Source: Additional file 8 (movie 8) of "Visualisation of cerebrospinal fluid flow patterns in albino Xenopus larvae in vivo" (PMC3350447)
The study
The authors inject polystyrene beads into the brain ventricles of living, anaesthetised albino Xenopus laevis larvae, which have transparent skin and a translucent brain, and film the beads to follow the cerebrospinal fluid (CSF).

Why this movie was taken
It is part of the basic description of CSF movement in the ventricles of untreated larvae. It shows a stage 48 larva in dorsal view, with the upper (dorsal) region of the fourth cerebral ventricle in view. It is a single transmitted-light panel with no fluorescence. The small dark dots are taken to be the BSA-coated beads, which act as passive tracers of the fluid. White 3.1 µm and blue 5.8 µm beads were mainly used; which kind is in this movie is not stated. The matching figure panel gives a recording of 1.5 s; the movie has 23 frames, with no printed clock or scale bar. Anterior is probably at the top, but this is not stated for this movie.

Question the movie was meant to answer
How do the beads move in this region of the ventricle, and does their movement follow any pattern?

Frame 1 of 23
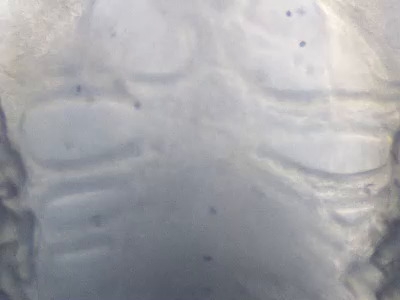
The fourth ventricle is the CSF-filled cavity of the hindbrain, seen here through the larva's transparent skin. Its thin roof carries the choroid plexus, an epithelium that in vertebrates secretes much of the CSF. The paired transverse ridges, which fan out on either side of a midline strip and bound pale pockets, are probably folds of this plexus and roof, made visible by refraction rather than by any label. In other vertebrate brains, CSF is moved by secretion, by motile cilia on the ependymal lining, and by heartbeat-linked pressure pulses; body movement can add to this, but anaesthesia should limit it here. The beads have no propulsion of their own, so they test which drive dominates locally: cilia should give steady, directed or circulating paths, cardiac pulsation a rhythmic to-and-fro, and still fluid only slight Brownian jitter.

At the start, the ventricle holds sparse, separate beads: several in or over the anterior pocket on one side, others beside the folds opposite, and two near the midline further back, probably caudally. Some are crisp and others blurred, so the tracers likely lie at different depths. One frame cannot show whether the fluid is moving, or whether any bead is stuck to tissue.

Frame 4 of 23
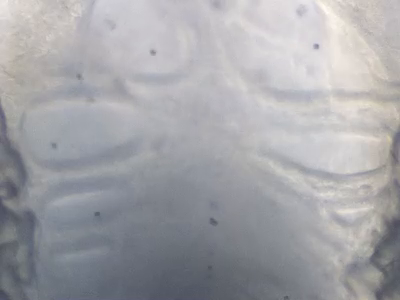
The CSF is carrying the beads in coherent, directed streams, which rules out still fluid as the whole explanation. Near the midline, a bead (possibly a joined pair) travels toward the presumed anterior end, and another is followed by a third entering behind it. The fastest bead crosses a fold into the anterior pocket, covering many bead diameters, far beyond Brownian jitter. The folds stay put, so neither tissue motion nor stage drift explains this.

Direction and speed depend on place: one bead in the opposite anterior pocket heads laterally, as does one in the lateral pocket behind the fast bead, while others barely move. Several beads sharpen, suggesting some movement in depth.

Such local directionality fits ciliary driving, though cilia are not resolved. Yet the two fastest beads slow by similar fractions, and none reverses. They may be entering slower fluid, or a cardiac pulse may be modulating the stream; three steps cannot separate these.

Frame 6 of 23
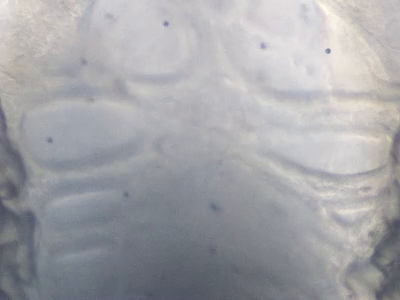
The CSF continues to run forward through the hindbrain ventricle, and its paths now begin to look organised. Caudally, a bead from each flank moves toward the midline and the presumed anterior end, while the midline bead or pair and its follower advance along the same axis. In one anterior pocket the fast bead still runs forward. In the other, a newly visible bead, probably rising into focus, leaves the midline side and moves laterally and slightly backward, following the direction of the bead ahead of it. This convergence caudally and spreading anteriorly may be part of a recirculation, but no loop has closed.

The step into frame 5 is about twice the steps on either side of it for slow and fast beads alike, wherever they lie. One shared factor of about two is what a skipped frame would give, so it is not good evidence for a cardiac pulse. Allowing for it, the midline beads still slow while the flank bead speeds up as it turns medially. Fluid speed therefore depends on place, as a steady, probably cilia-driven stream would allow, and no bead reverses.

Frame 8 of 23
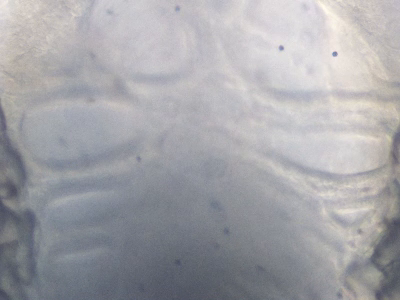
The CSF is running forward in a fairly steady stream. The flank bead takes two similar steps, turning from its medial course to a more forward one beside the folds, and the bead in the anterior pocket ahead of it also holds its pace. In the opposite pocket, the trailing bead closes on the slower one nearer the side. Further forward in that pocket, a blurred bead separates from a near-overlapping neighbour and starts moving backward, so the fluid there is not all going the same way.

At the midline, a newly sharp bead covers a long step forward while the blurred bead or pair just ahead barely moves. A pulse should affect both, so this fits fluid layers of different speed at different depths, though the slow pair could be touching the roof. New beads caudally show continued supply.

In the lateral pocket, the bead I described as heading laterally now drifts medially and blurs. This may be a turn in a recirculating, probably cilia-driven flow, with movement in depth, but its final position is faint and no loop has closed.

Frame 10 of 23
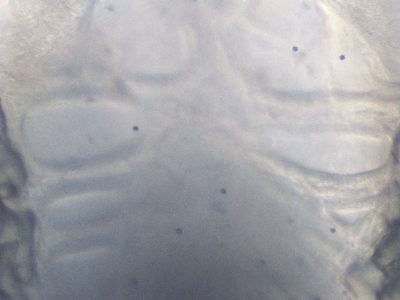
The CSF is moving as stacked layers with different directions, which makes a three-dimensional recirculation more likely. The sharp midline bead makes two long, similar steps forward and passes the blurred bead or pair, which hardly shifts. This confirms separate speeds along one axis: the slow one may lie in sluggish fluid or be stuck to tissue.

On one flank, the bead beside the folds runs forward to the medial end of the lateral pocket, then bends slightly outward. Over the same pocket, the fainter bead keeps moving medially, which supports the turn I suspected earlier. A dim bead further forward also moves medially. In the opposite anterior pocket, lateral movement continues, and a caudal bead beyond the folds heads toward the midline.

Some beads slow on the second step while the medially moving ones speed up, and none reverses. That argues against one pulse driving all the fluid, and fits local, probably ciliary, driving. No single bead has completed a loop.

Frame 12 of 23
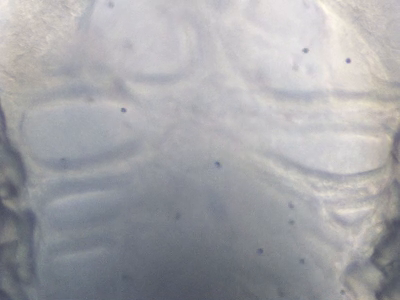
The CSF now shows opposing layers on both flanks, which strengthens the three-dimensional recirculation idea. In the anterior pocket where two sharp beads drift laterally and slow, a blurred bead beneath or above them moves backward and slightly medially. On the other side, the bead that ran forward beside the folds keeps its pace and bends further outward over the lateral pocket, while a dim bead ahead of it moves steadily medially. Tracers stacked over one another thus move in different directions, as expected if the fluid turns over in depth.

Near the midline, the forward stream continues but its beads take shorter second steps, while caudal flank beads moving medially appear to speed up, though one passes close to a near-stationary bead and the two could be confused. A single pressure pulse poorly explains these opposite changes; locally driven flow, probably ciliary, fits better. Several beads barely move, perhaps stuck or in sluggish fluid. No bead has closed a loop.

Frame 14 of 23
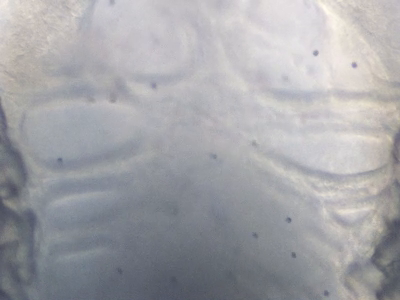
The CSF keeps a fast forward stream running along the medial side of the folds, now visible on both flanks. On the flank where I feared confusing two beads, one separates cleanly. It runs forward and medially, then turns more directly forward past the medial end of the lateral pocket in two long, almost equal steps, while its close neighbour barely shifts. On the other flank, the stream picks up a bead from the lateral pocket: the faint one that had drifted laterally, turned and crossed the pocket medially now bends forward toward the anterior pocket and sharpens, as if carried into the focal plane. Although it is faint in places, its path makes a clear turn from lateral to medial to forward. A bead further out follows a different lane, creeping forward and outward.

Opposing paths also persist: one anterior pocket carries sharp beads slowly laterally and a blurred one backward and medially, and the other keeps a dim bead moving medially at steady speed. Caudal flank beads speed up as the midline bead slows and fades, so one shared pulse still explains the pattern poorly. Steady, local driving, probably by cilia, fits better. Recirculation remains an inference, since no bead completes a loop.

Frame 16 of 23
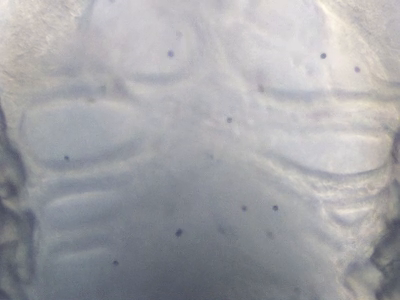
The CSF's caudal flow funnels inward from one flank: four beads beyond the folds drift forward and medially, three clearly speeding up on the second step, as if entering a faster stream. At the caudal midline, a blurred bead or pair runs almost straight forward and sharpens, suggesting a change in depth. The probable leader of the flank stream, which I described as turning forward past the lateral pocket, now veers toward the midline and slows.

Further forward, the sides differ. In one anterior pocket, a sharp bead and a dim one ahead both move medially, the sharp one also forward. In the opposite pocket, sharp beads creep laterally and backward while the blurred one continues medially and backward, nearing the pocket's medial edge. That could feed a return path, but no loop has closed.

Flank beads speed up while central and anterior beads slow, favouring local, probably ciliary, driving over one shared pulse, though a regional pulsatile component remains possible.

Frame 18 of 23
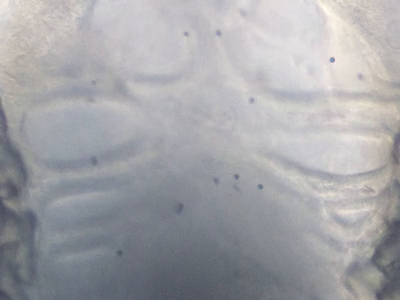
The CSF now shows the strongest sign yet of a return path. The blurred bead that was heading backward and medially leaves the anterior pocket, crosses its bounding fold and sharpens, then nearly stops at the edge of the forward stream. It is probably meeting opposing or slow fluid, though contact with the roof would look similar. In the same pocket, the outermost sharp bead curves increasingly backward, as a turning flow would.

The two sides also exchange fluid. In the opposite anterior pocket, a dim bead sharpens as it moves medially to the midline and bends slightly backward, while its companion follows obliquely forward.

Caudally, four beads converge toward the midline stream. The two initially blurred ones move nearly twice as fast and gain on the sharp pair, so flow is sheared with depth. The two leaders and the midline pair slow on the second step, whereas the two trailing beads hold or slightly gain speed, and the lateral-pocket bead speeds up medially. Speed thus follows each bead's place along the stream, which suits local, probably ciliary, driving better than one uniform pulse. No loop closes.

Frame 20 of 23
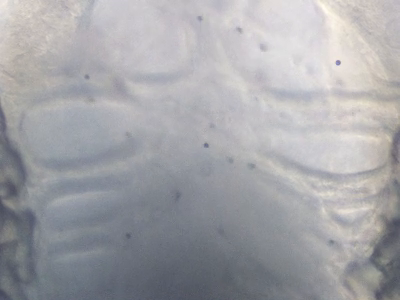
The CSF gives its clearest case yet of a turning flow: the outermost bead in one anterior pocket, which had moved laterally and then curved backward, now heads medially, accelerating and blurring as it probably changes depth. It nearly completes a U-turn, while its sharp neighbour still creeps laterally and backward. The bead that stalled by the fold barely shifts and fades, so it is probably moving in depth, which makes simple sticking to the roof less likely.

Cross-midline exchange also feeds this pocket. The bead that reached the midline continues into it, and a blurred one entering beside it sweeps backward and laterally, sharpening as it slows.

Caudally, the faster, initially blurred beads overtake the sharp pair, confirming shear with depth. Three of the four slow strongly on the second step and the leading one only slightly, while the opposite lateral-pocket and caudal flank beads hold nearly steady. The sharp pair brakes and fades close to where an earlier midline bead had slowed, stalled and faded several frames before. That repeat at one place, rather than at one moment, points to a zone where the forward stream ends, perhaps by turning down or up out of the focal plane. It needs no pulse, so steady local driving, probably ciliary, remains the better explanation. No loop has closed.

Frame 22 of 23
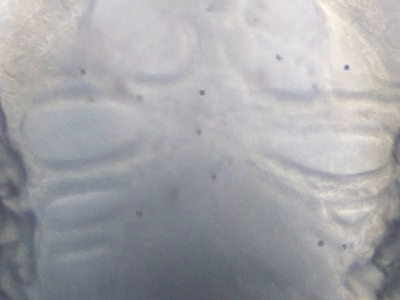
The CSF extends the return path seen earlier. The bead that had begun its U-turn in the anterior pocket continues medially, slightly faster, then bends backward onto the bounding fold, close to the route of the bead that stalled before it. Another bead enters that pocket laterally and backward while slowing and sharpening, so successive tracers seem to be taking a similar turning path, though none has completed a loop.

The forward stream persists with unequal speeds. Of the midline beads, one runs far ahead but halves its pace, and the sharp one behind it slows similarly. A bead arriving from the caudal midline holds almost its full long step, and the flank bead beside the lateral pocket speeds up toward the anterior pocket. The overtaken pair barely moves and fades, probably shifting in depth rather than simply sticking.

Slowing in one part of the stream alongside acceleration in another again favours local, probably ciliary, driving over one shared pulse. Depth motion could exaggerate the apparent speed changes.

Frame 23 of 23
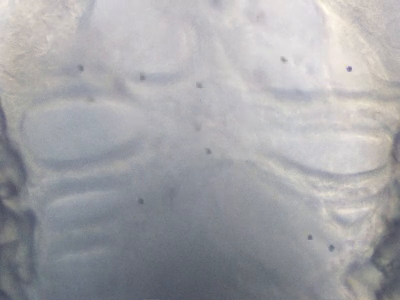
The CSF ends the recording still running forward in the same lanes and turning back in the same anterior pocket, so the pattern persists to the end. A bead takes another long step up the midline, roughly halving the gap to the slow, fading one ahead, while the leading midline bead only creeps forward. On one flank, a bead makes a similarly long step past the lateral pocket to the edge of the anterior pocket. Caudally, the opposite flank still feeds beads medially.

In the turning pocket, two beads continue laterally and slightly backward while the dim U-turn bead appears to move medially along the bounding fold, though it is hard to distinguish there.

Overall, the tracers show regional, depth-layered, directed flow: caudal convergence, forward streaming and a partial return. About 1.5 s probably spans more than one heartbeat, yet I saw no rhythmic reversal. Ciliary driving remains the likeliest main cause, but neither cilia nor a closed loop was seen, and pulsatile modulation is not excluded.

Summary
CSF fills the hindbrain's fourth ventricle, and passive beads report how it is driven. Times assume even frame spacing over 1.5 s, although one interval (frames 4–5) looks doubled. By about 0.2 s (frame 4), beads already travel many diameters along directed paths while the folds, probably choroid plexus and roof, stay still. By about 0.5 s (frame 8), forward streaming is evident at the midline and beside the folds. At about 0.9 s (frame 14), forward lanes run on both flanks, one fed by a bead that turned inside a lateral pocket, while beads in the anterior pockets move laterally, medially or backward. From 1.0 to 1.2 s (frames 16–18), caudal flank beads speed up and converge on the midline, and a bead crosses from one anterior pocket to the midline. Another leaves the opposite pocket backward and stalls near the forward stream. Around 1.3–1.4 s (frames 20–22), converging beads brake and fade, and one bead nearly completes a U-turn. The lanes persist to 1.5 s. Beating cilia probably supply the steady drive, though none are resolved. In Xenopus tropicalis tadpoles the fourth-ventricle roof bears polarised multiciliated cells, CSF circulation stops when cilia are paralysed, and no cardiac contribution was found (PMC7731788).

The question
The movie answers largely yes. The beads follow a pattern: caudal flank beads converge (frames 6, 16–18), the stream runs toward the presumed anterior end along the midline and folds (frames 4–14, 22–23), midline beads slow and fade partway forward (frames 5–8, 12–16, 18–22), and beads turn in the lateral and anterior pockets (frames 5–23). Nearly all tracked steps in the caudal half point forward. In the companion movie of the lower fourth ventricle, nearly all caudal steps run backward and outward, which fits one overturning circulation, although no bead is seen passing between levels. I saw no rhythmic reversal, but about 1.5 s, a few heartbeats at most, cannot exclude pulsatile modulation. The cause is not shown, and large steps between frames leave some bead identities uncertain.

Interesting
1. Successive midline beads accelerate, then brake and fade over a similar stretch of the ventricle at different times (frames 5–8, 12–16, 18–22). This may be where the dorsal stream leaves the focal plane to feed the lower, backward flow. I am fairly sure the slowing is tied to place, and moderately sure of the change in depth, since the movie does not report its direction. Fast focal stacks following single beads would test it.

2. Beads turn on both sides, apparently in the same rotational sense. On one side a bead runs forward near the lateral edge, then medially across its pocket and over the midline (frames 1–22), while in the other pocket beads go laterally, backward and then medially (frames 6–23). This could be one asymmetric swirl spanning the midline rather than two mirror-image vortices. My confidence is moderate for cross-midline exchange and lower for a single swirl, since tilt, different depths and few tracers could mislead. Longer recordings of several level larvae would decide.

3. Beads at nearly the same place move at different speeds or in opposing directions (frames 10–12, 18–20). Layered flow from ciliated surfaces would explain it, but plexus secretion may add to it: posterior hindbrain flow was reduced, not abolished, in Xenopus with ciliary gene knockdown (PMC6470164). I am fairly sure of the shear, less of its cause. Arresting cilia, or the heart, during time-stamped depth-resolved imaging would separate these drives.

